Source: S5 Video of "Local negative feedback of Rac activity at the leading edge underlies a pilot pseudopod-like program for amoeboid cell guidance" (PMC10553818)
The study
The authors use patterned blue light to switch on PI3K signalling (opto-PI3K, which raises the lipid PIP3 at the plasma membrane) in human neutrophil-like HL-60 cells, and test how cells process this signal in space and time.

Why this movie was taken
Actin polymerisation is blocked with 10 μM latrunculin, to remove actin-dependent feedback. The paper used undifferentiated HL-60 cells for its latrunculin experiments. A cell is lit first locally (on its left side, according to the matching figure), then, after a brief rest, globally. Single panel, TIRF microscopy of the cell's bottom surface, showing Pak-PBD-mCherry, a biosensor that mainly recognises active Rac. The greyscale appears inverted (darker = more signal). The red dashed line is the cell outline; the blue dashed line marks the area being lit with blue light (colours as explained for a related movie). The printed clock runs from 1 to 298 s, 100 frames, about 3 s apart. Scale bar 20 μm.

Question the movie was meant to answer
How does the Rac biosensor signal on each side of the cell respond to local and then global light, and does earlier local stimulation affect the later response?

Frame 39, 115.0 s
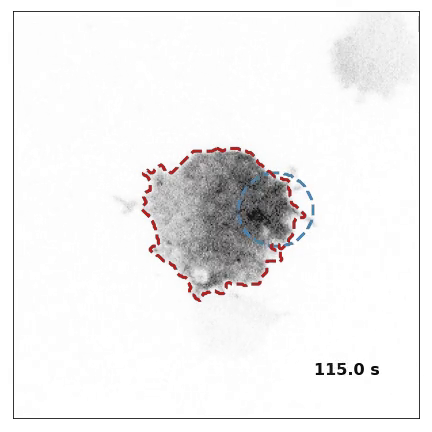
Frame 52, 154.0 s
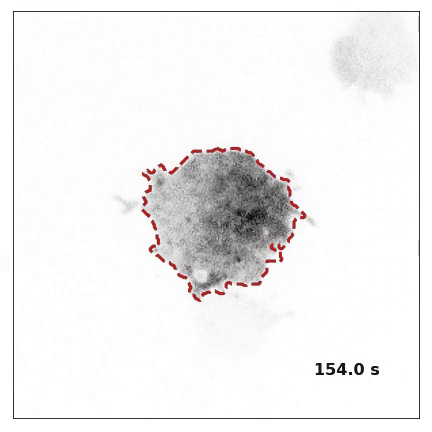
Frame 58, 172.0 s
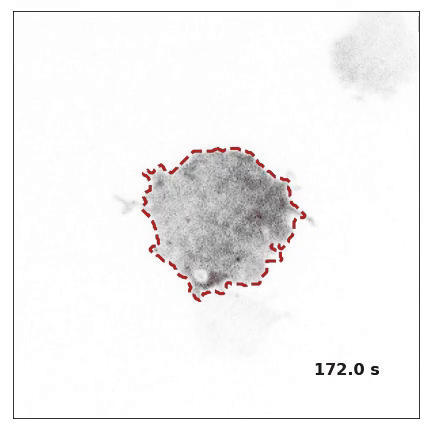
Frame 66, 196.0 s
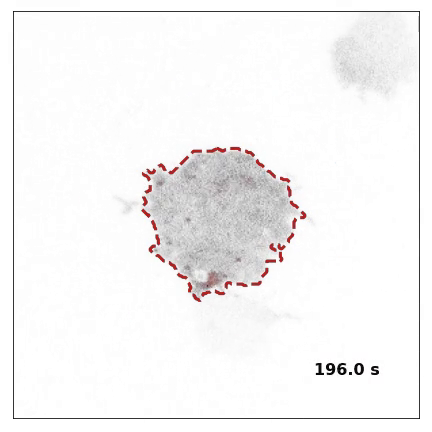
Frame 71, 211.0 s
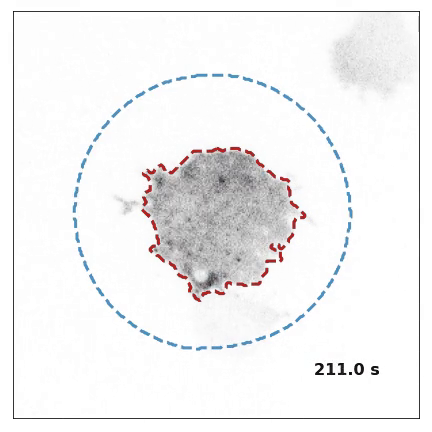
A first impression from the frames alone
Rac signal seems to rebound upward after the local light is switched off. Seen: the light mark is present at 136 s and gone by 145 s. At 151-154 s Pak-PBD on the formerly lit side and adjoining mid-cell looks stronger and broader than at 136 or 145 s, then falls by 169 s. Note 6 recorded only a small mid-cell regain, and the summary treated this period as a hold. Inference: removing an activating input should not raise output. A brief rise is expected if PI3K or light also drives a restraint that fades faster than PIP3 or active Rac, as in an incoherent feedforward loop. Alternatives are frame noise, reversible dimming of mCherry by blue light, and late spread of PIP3.

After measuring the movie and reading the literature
Small Rac rise around light-off, cause unproven
In one actin-blocked cell the Rac sensor rose by about 6% beside the lit spot for roughly 10 seconds as the local light went off, but the lit spot itself did not rise and the gain partly refilled a dip that had formed while the light was still on, so a response to losing the light is not shown.

What cannot be tested comes first. The cause of this event needs many aligned light-off steps, a PIP3 channel in the same cell and an inert mCherry control; none is available. Everything below on the main movie is one light-off in one cell.

When PI3K input is removed, Rac should fall. The first reader saw it rise and proposed a fast-fading restraint. The light mark disappears between 142 and 145 s. From 139 to 151 s the sensor climbs from 117 to 128.5 in the ring beside the spot and from 91 to 99 in mid-cell, before declining from about 157-160 s. The rise is real and broad: 0 of 15 windows of the lit plateau and 0 of 17 under global light match it in ring, mid-cell or whole cell, and 14 of 63 small discs gain 10% or more, against 7 at most under steady light. Dividing by the unlit neighbour makes it larger. These counts speak against calling it ordinary noise, although the windows overlap and few are independent.

Other facts speak against an off-response. The lit zone, where a restraint should be strongest, does not rise (x0.997). An equally unusual fall came first, under light: the whole cell's deepest window is x0.898 (z -5.2). The later peak regains about half of that loss in the whole cell, 0.68 in the ring and 0.29 in the lit zone; only the dim far flank goes beyond it, and its step came at 142 s, still under light. Against an extrapolated decline, however, the ring is 6.6% above trend. Single discs rise as high under steady light at 112 and 289 s.

S1 offers two removals. Neither shows a whole-cell rise beyond noise (x0.873, x1.014), and the vacated side gives x0.785 and x0.974. At the second, the left and middle strips (x1.064, x1.025) sit just at or above all 18 plateau windows, each z 1.5, a weak point for the reader's idea. S8B averages, about 90 cells each, hold for about 10 s and fall, without a rebound; they use whole-cell means and could hide a flank effect. Fig 3D plots only a left-right difference. S10A falls directly. In related cells, Cdc42 attenuates and undershoots on light removal.

I favour an unusually broad fluctuation overlapping the normal lag before Rac declines, about 60%; a flank off-response remains possible at about 15%. Rac oscillation in differentiated latrunculin-treated cells is already cited by the paper; what is left as new is a single irregular event in an undifferentiated cell. Focus, lamp change and PIP3 spread are not fully excluded.

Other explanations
1. Off-response from a restraint fading faster than PIP3 or active Rac: about 17%. For: timing, and 0 of 32 steady windows match. Against: absent in the lit zone, where restraint should be strongest; absent from S8B averages; S1 vacated side x0.785 and x0.974; the reported recovery half-time of inhibition is 89 s, slower than the Rac fall. Needed test: many aligned light-off steps with flank regions; not available. 
2. Focus, lamp or compression change: about 10%. For: all regions are low at 136-139 s and the neighbour touches 19.5 at 139 s. Against: the neighbour does not rise after (x0.979), and dividing by it enlarges the rise. The neighbour is dim, so a change in focus of this cell alone is not excluded. 
3. Late spread of PIP3: about 10%. For: the gain lies next to the spot. Against: it is one-sided and follows a dip; S1 PIP3 does not rise beyond its noise at the second removal (0.973-0.997). Not testable in this cell. 
4. Reversible blue-light dimming of mCherry: about 3%. Against: the lit zone drops 2.7% at the first unlit frame; the gain is outside the circle. Inert mCherry control not available.

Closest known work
PMC10553818 (source, opened): nearest. Same cells, sensor and light-off; averages hold, then undershoot. It cites Rac oscillations in differentiated latrunculin-treated cells. Left as new: one broad dip-and-recovery in one undifferentiated cell under opto-PI3K. 
PMC8595684 (opened, passages): optogenetic receptor, Cdc42 sensor in neutrophil-like cells; on removal the response attenuates at once and undershoots, more with latrunculin. Opposite sign; different GTPase and input. 
PMC12874148 (opened, passages): models of the source data with a Rac inhibitor; no rise after light-off in the passages read. 
PMC11658709 (search abstract only): Rac1 oscillations in Dictyostelium; different organism, no optogenetics.

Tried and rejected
My first draft called this ordinary wandering at 80%. The added counts went against that: no steady-light window matches the broad rise, so I lowered it to 60% and dropped the verdict "not real". Scripts that failed and were redone: checks (empty masks). No regular rhythm: residual autocorrelation shows no common period. A photophysical step was sought and not found. Literature searches found no Rac rise on light removal.

